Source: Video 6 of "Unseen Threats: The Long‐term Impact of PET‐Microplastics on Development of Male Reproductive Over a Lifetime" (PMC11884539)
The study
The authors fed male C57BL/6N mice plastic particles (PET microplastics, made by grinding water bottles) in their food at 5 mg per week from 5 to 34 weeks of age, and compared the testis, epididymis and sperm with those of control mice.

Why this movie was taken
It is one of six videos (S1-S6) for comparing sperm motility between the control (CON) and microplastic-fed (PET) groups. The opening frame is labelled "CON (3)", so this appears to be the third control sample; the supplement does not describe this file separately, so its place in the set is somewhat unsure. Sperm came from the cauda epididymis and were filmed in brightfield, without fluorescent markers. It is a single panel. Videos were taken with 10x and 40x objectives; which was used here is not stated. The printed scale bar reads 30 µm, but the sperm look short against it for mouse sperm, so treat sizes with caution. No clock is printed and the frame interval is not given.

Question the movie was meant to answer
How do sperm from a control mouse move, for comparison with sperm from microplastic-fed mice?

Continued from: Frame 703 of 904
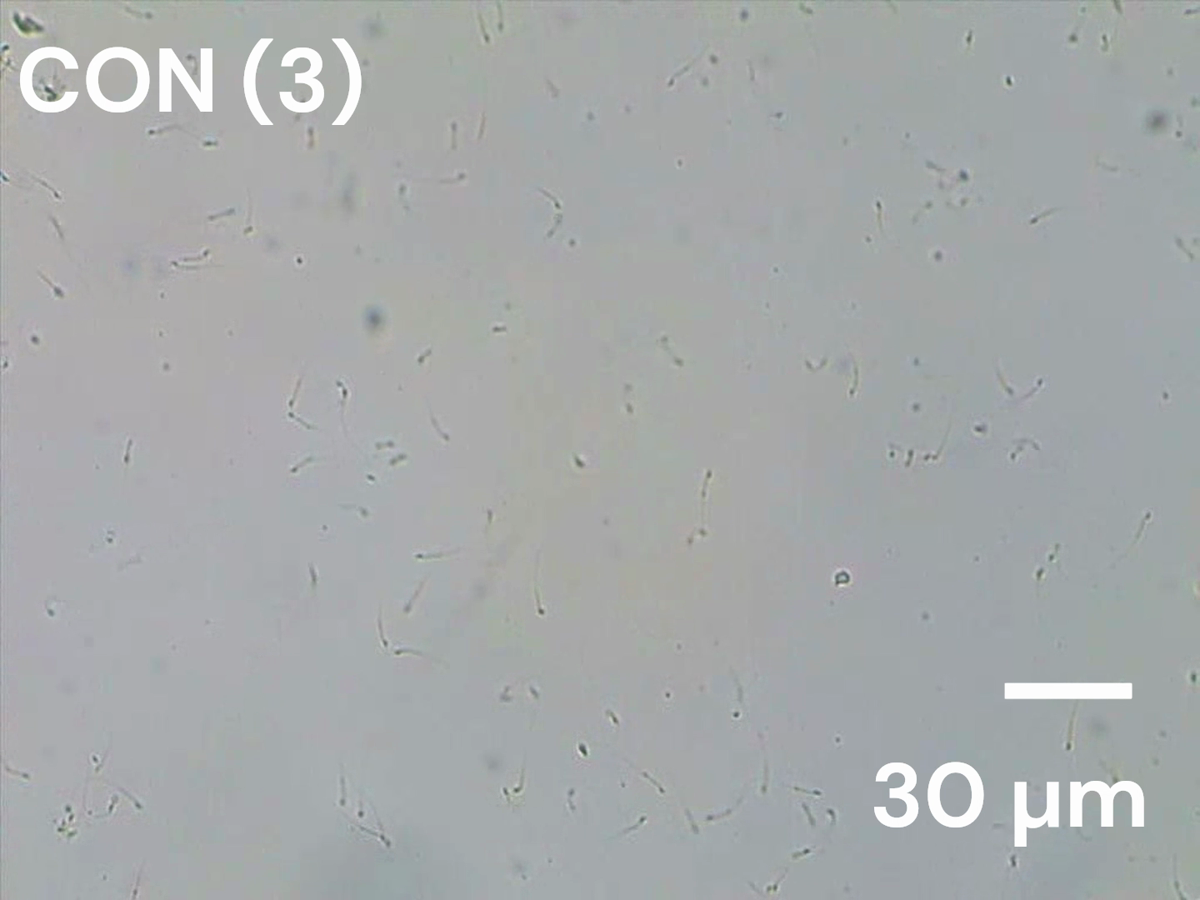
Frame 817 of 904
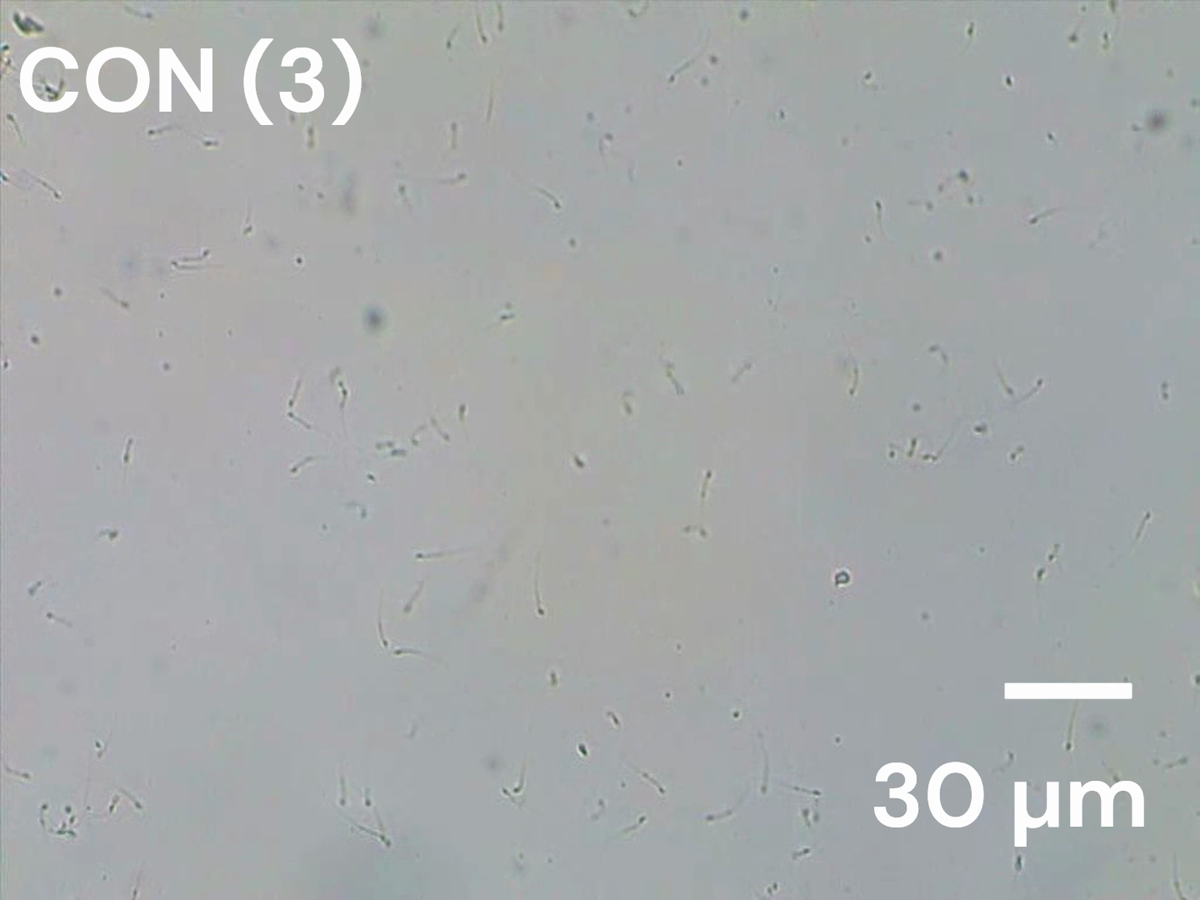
The progressive control sperm still hold independent courses and differ widely in net speed. The fastest seems to climb from below the long-tailed group left of centre, threading between its stationary members by about six visible lengths until it lies beside a fixed head. Over the same interval another travels rightward by about three lengths, straight across an upright cell's tail, before fading, and a third creeps down past a fixed curved sperm. Since they share one medium, this spread probably reflects differences in beat strength, waveform or depth between cells.

Near the left edge, what looked like one sperm with a dark head was a sperm lying against a round particle: the sperm leaves rightward and the particle stays, so contact did not trap it.

The cell below the upright sperm and others beside the long-tailed group still flex almost in place, so axonemes remain powered even where thrust fails. Many others are fixed, with no clear loss of motility.

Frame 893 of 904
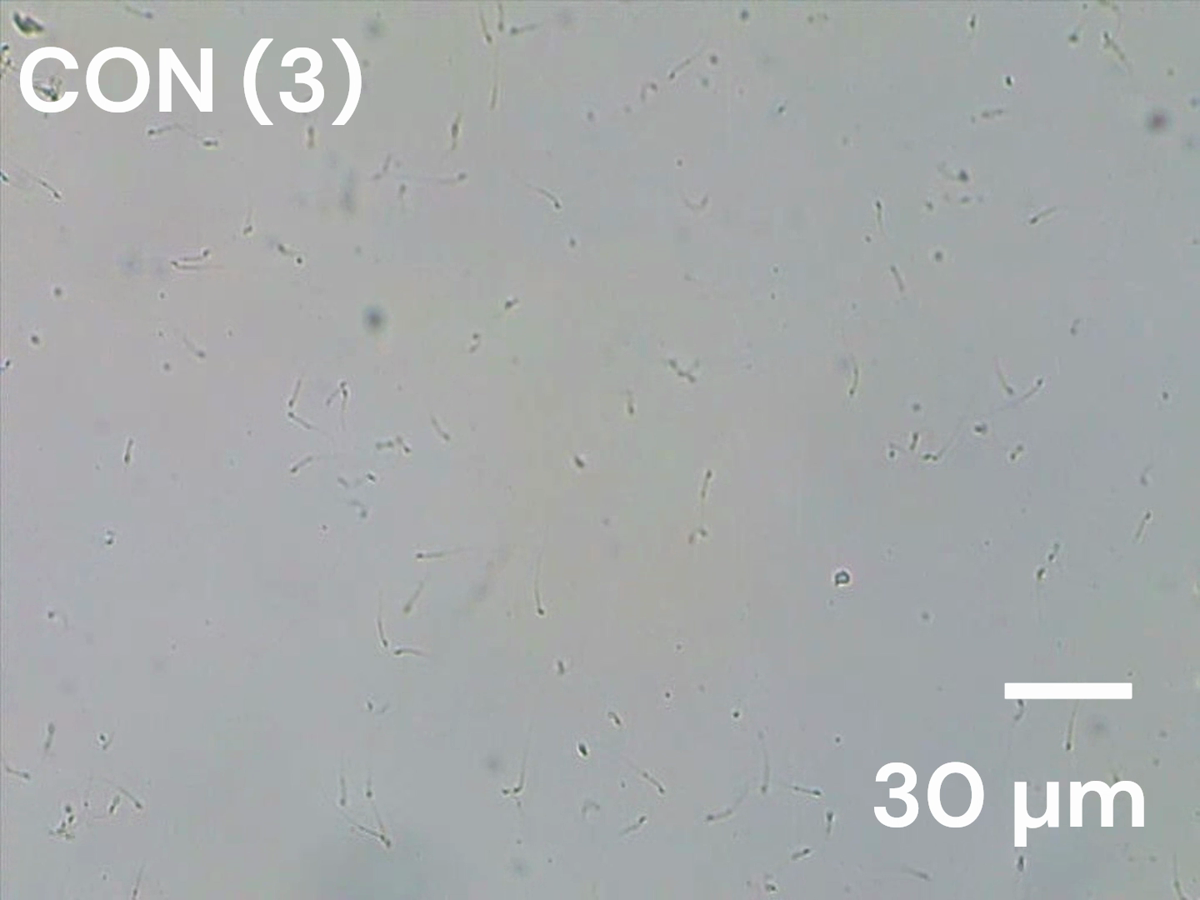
The progressive control sperm are still swimming near the end of the movie, and contact with a stationary cell still does not stop them. The sperm last seen beside a fixed head in the long-tailed group goes on up and to the left, flexing as it travels several visible lengths to a small round body. Another climbs more than two lengths from the right of the same group until it lies just below a rigid, slowly drifting cell. From the right, a third swims left until it overlaps a sperm that has been flexing in place; earlier contacts were passes, so this is not yet evidence of binding. In the upper centre, two neighbours diverge, one up and right, the other down and right.

The cell below the upright sperm keeps changing outline on the spot, with the same cycle of about 16 frames as near the start, and many others are fixed. This control baseline is therefore mixed: dynein-driven beating persists without visible decline, but only some cells turn it into progress. Swimmers advance by roughly half a visible length per beat; without a frame interval this cannot be turned into an absolute speed.

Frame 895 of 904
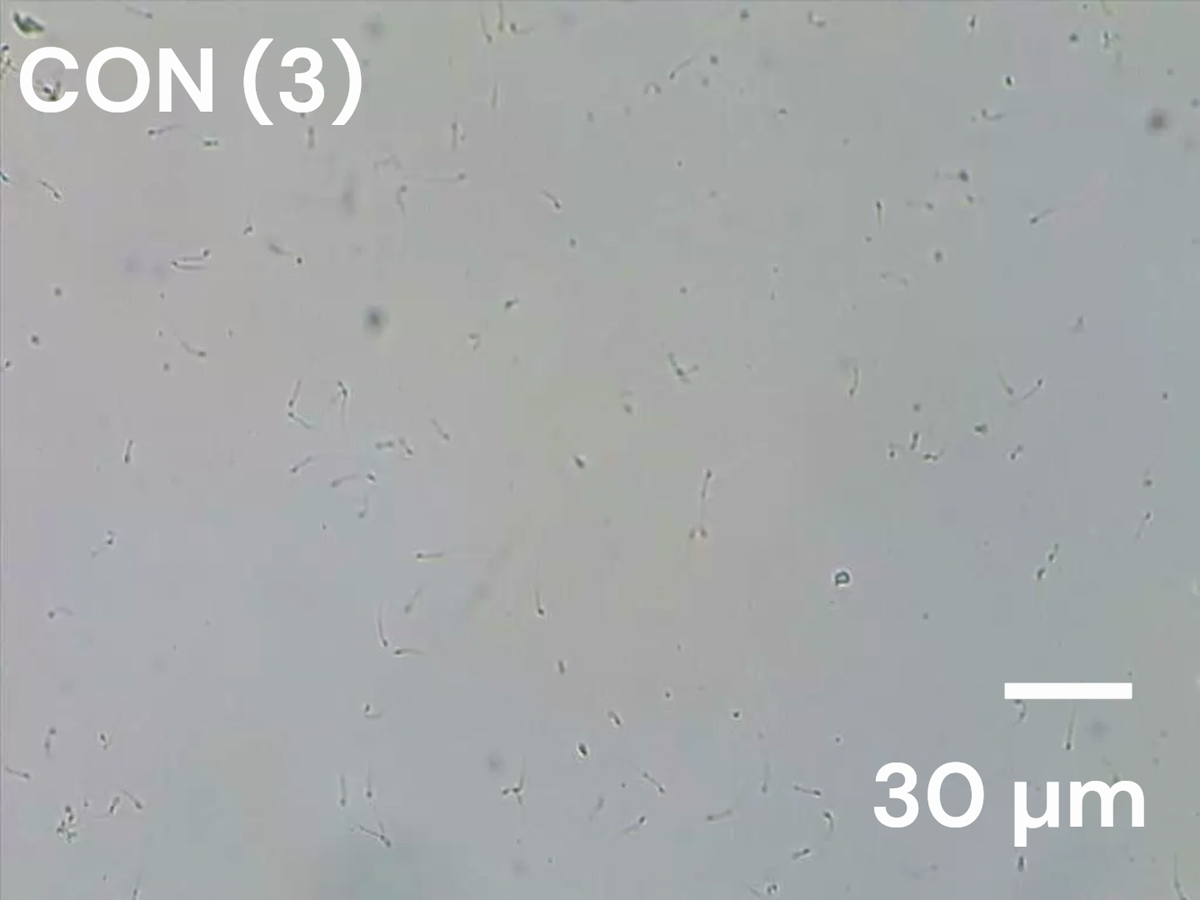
The flagella of these control sperm are still cycling quickly near the end, with bends redrawn across two frames while heads make little clear progress. Beside the long-tailed group left of centre, a sperm that looked like a faint, broken outline becomes a continuous curved cell, and the one below it swings from slanted to upright with a hooked end. Toward the left edge, another sperm's tail swings from downward to sideways about a nearly fixed head. In the upper right, a slanted sperm becomes a crosswise arch, so this activity is widespread. Dynein is therefore probably still powered by ATP.

A faint, tail-like outline now extends from a compact body near the left edge. That body has been flexing at this same place since early in the movie, so the outline is most simply its own beating tail coming into view, not a new arrival. Fixed cells keep their postures, and their fainter distal tails reflect image softening, not lost motility. The interval is too short to judge progress or show a decline.

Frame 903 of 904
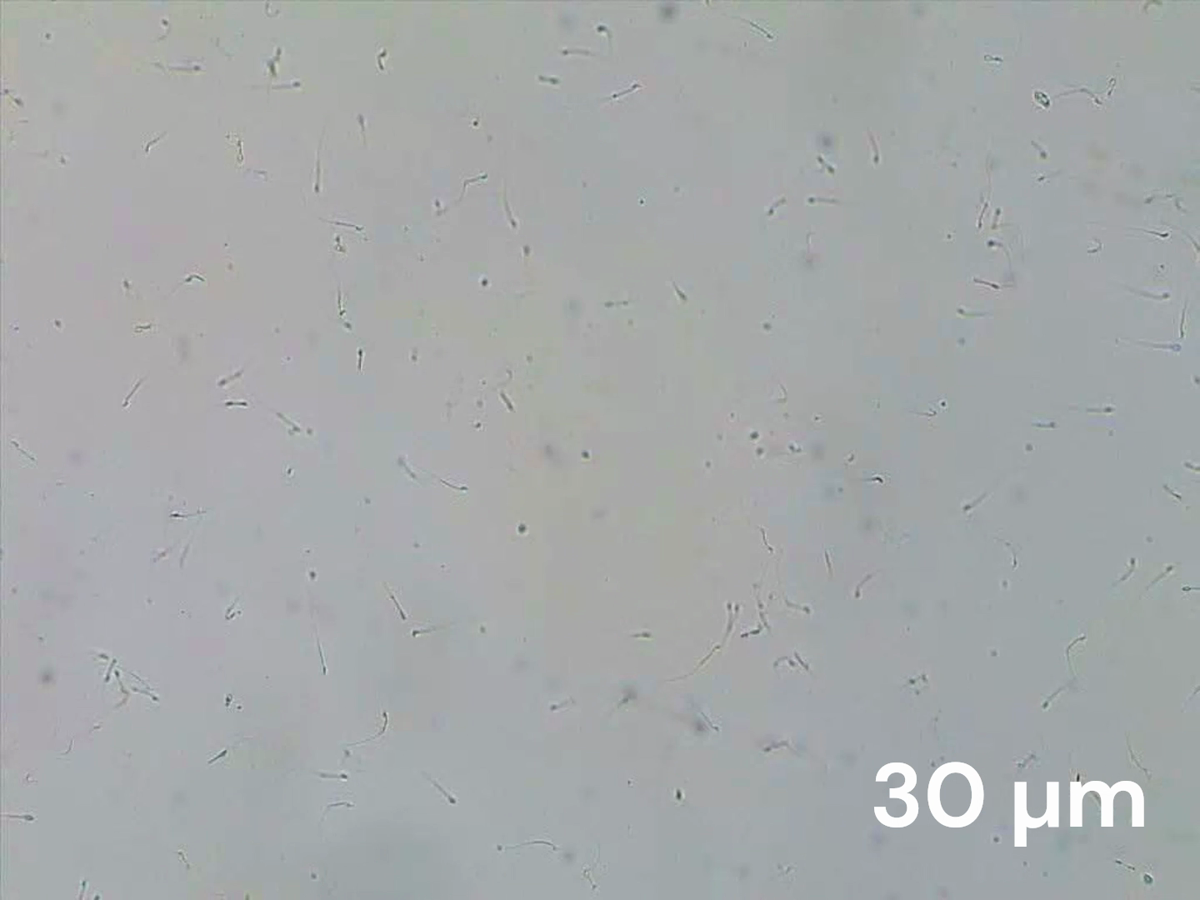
These control sperm show no biological transition here: the movie cuts to a different field, so every fixed cell and landmark is replaced at once, which swimming could not do. Up to the cut, the old field behaves as before. One sperm to the left goes from curved to straight to curved with little travel, and another beside the long-tailed group redraws its tail, while stationary neighbours hold their posture. Their axonemes thus remain active to the end of that sequence.

The new field lacks the "CON (3)" label, and the same closing picture ends the files labelled CON (1) and CON (2), so it cannot be assigned to this sample. Its sperm are mostly single and point in varied directions, with a few gathered in loose groups. Several tails look hooked or looped, which could be beat phases or fixed bends. Longer visible tails may reflect better focus. With no motion followed here, these cells cannot be called motile or immotile, nor compared with the earlier ones.

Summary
Cauda epididymal sperm from a control mouse swim by bending the flagellum. From other work, bicarbonate, cAMP and protein kinase A activate axonemal dynein, which consumes ATP; none of these was measured here. From the first 33 frames the sample is mixed: many sperm keep their place and posture, some beat on the spot, and others travel. At most moments about 15 to 20 sperm can be followed swimming, typically at one visible length (head plus near tail) per 35 frames, the fastest at more than twice that. Most cells beating in place cycle once in about 10 to 16 frames, so a swimmer gains roughly half a visible length per beat. Headings cover all directions with a weak upward bias. Unbending, unattached bodies drift slowly upward and to the right, so a weak flow exists, but at about a tenth of the swimming speed. Meetings in the upper centre (211-297), the centre (323-437) and with round particles (297-309, 703-751) ended in separation. Neither swimming speed nor beat period shows a decline before the cut to another, unlabelled field at frame 903. Times are frame numbers only, because no frame interval is known.

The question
The movie answers the question partly. Control sperm show a spread of behaviours: progressive swimming on nearly straight, differing courses (33-105 onward, most plainly 437-551), slow creeping (365-437), beating in place (159, 323, 597) and no visible movement (the long-tailed group, frames 1-895). No clear hyperactivation was seen; straight paths do not prove a symmetric beat, since rolling can straighten the path of an asymmetric one (PMC4354980). Absolute speed and beat frequency cannot be given, because the frame interval is unknown and the scale bar makes both heads and tails about six-fold too short. Percentage motile cannot be given because still sperm, particles and defocused cells are hard to separate. The files labelled CON (1) and CON (2) show this same recording frame for frame, so in these files the three control labels represent one recording, not three independent samples. It supplies a qualitative baseline and shows no treatment effect.

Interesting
1. Some sperm beat persistently without travelling, notably the one below the upright cell, whose head stays fixed while its tail swings to one side and back about every 16 frames from start to end. A head stuck to the glass is likely, since tethered mouse sperm pivot this way (PMC6023239); a weak or asymmetric beat could add to it. Confidence is moderate to high for tethering. Non-stick chambers and high-speed waveform tracking would test it.

2. Fixed and progressive sperm lie side by side throughout. The fixed cells do not follow the slow drift that carries unattached bodies, so they are probably adhered, but adhesion does not say whether they are dead, quiescent or poorly powered. Confidence is moderate for adhesion; the cause of stillness is unknown. Viability dye, mitochondrial potential dye, and bicarbonate or a cAMP analogue could separate these.

3. Moving sperm repeatedly met other sperm or particles, and most that could be followed moved on, suggesting little lasting adhesion between swimming cells under these conditions. Confidence is moderate, since identities blur at crossings and the loose groups at frame 903 were not followed. Three-dimensional tracking, with contact durations compared across cell densities and before and after capacitation, would test this.

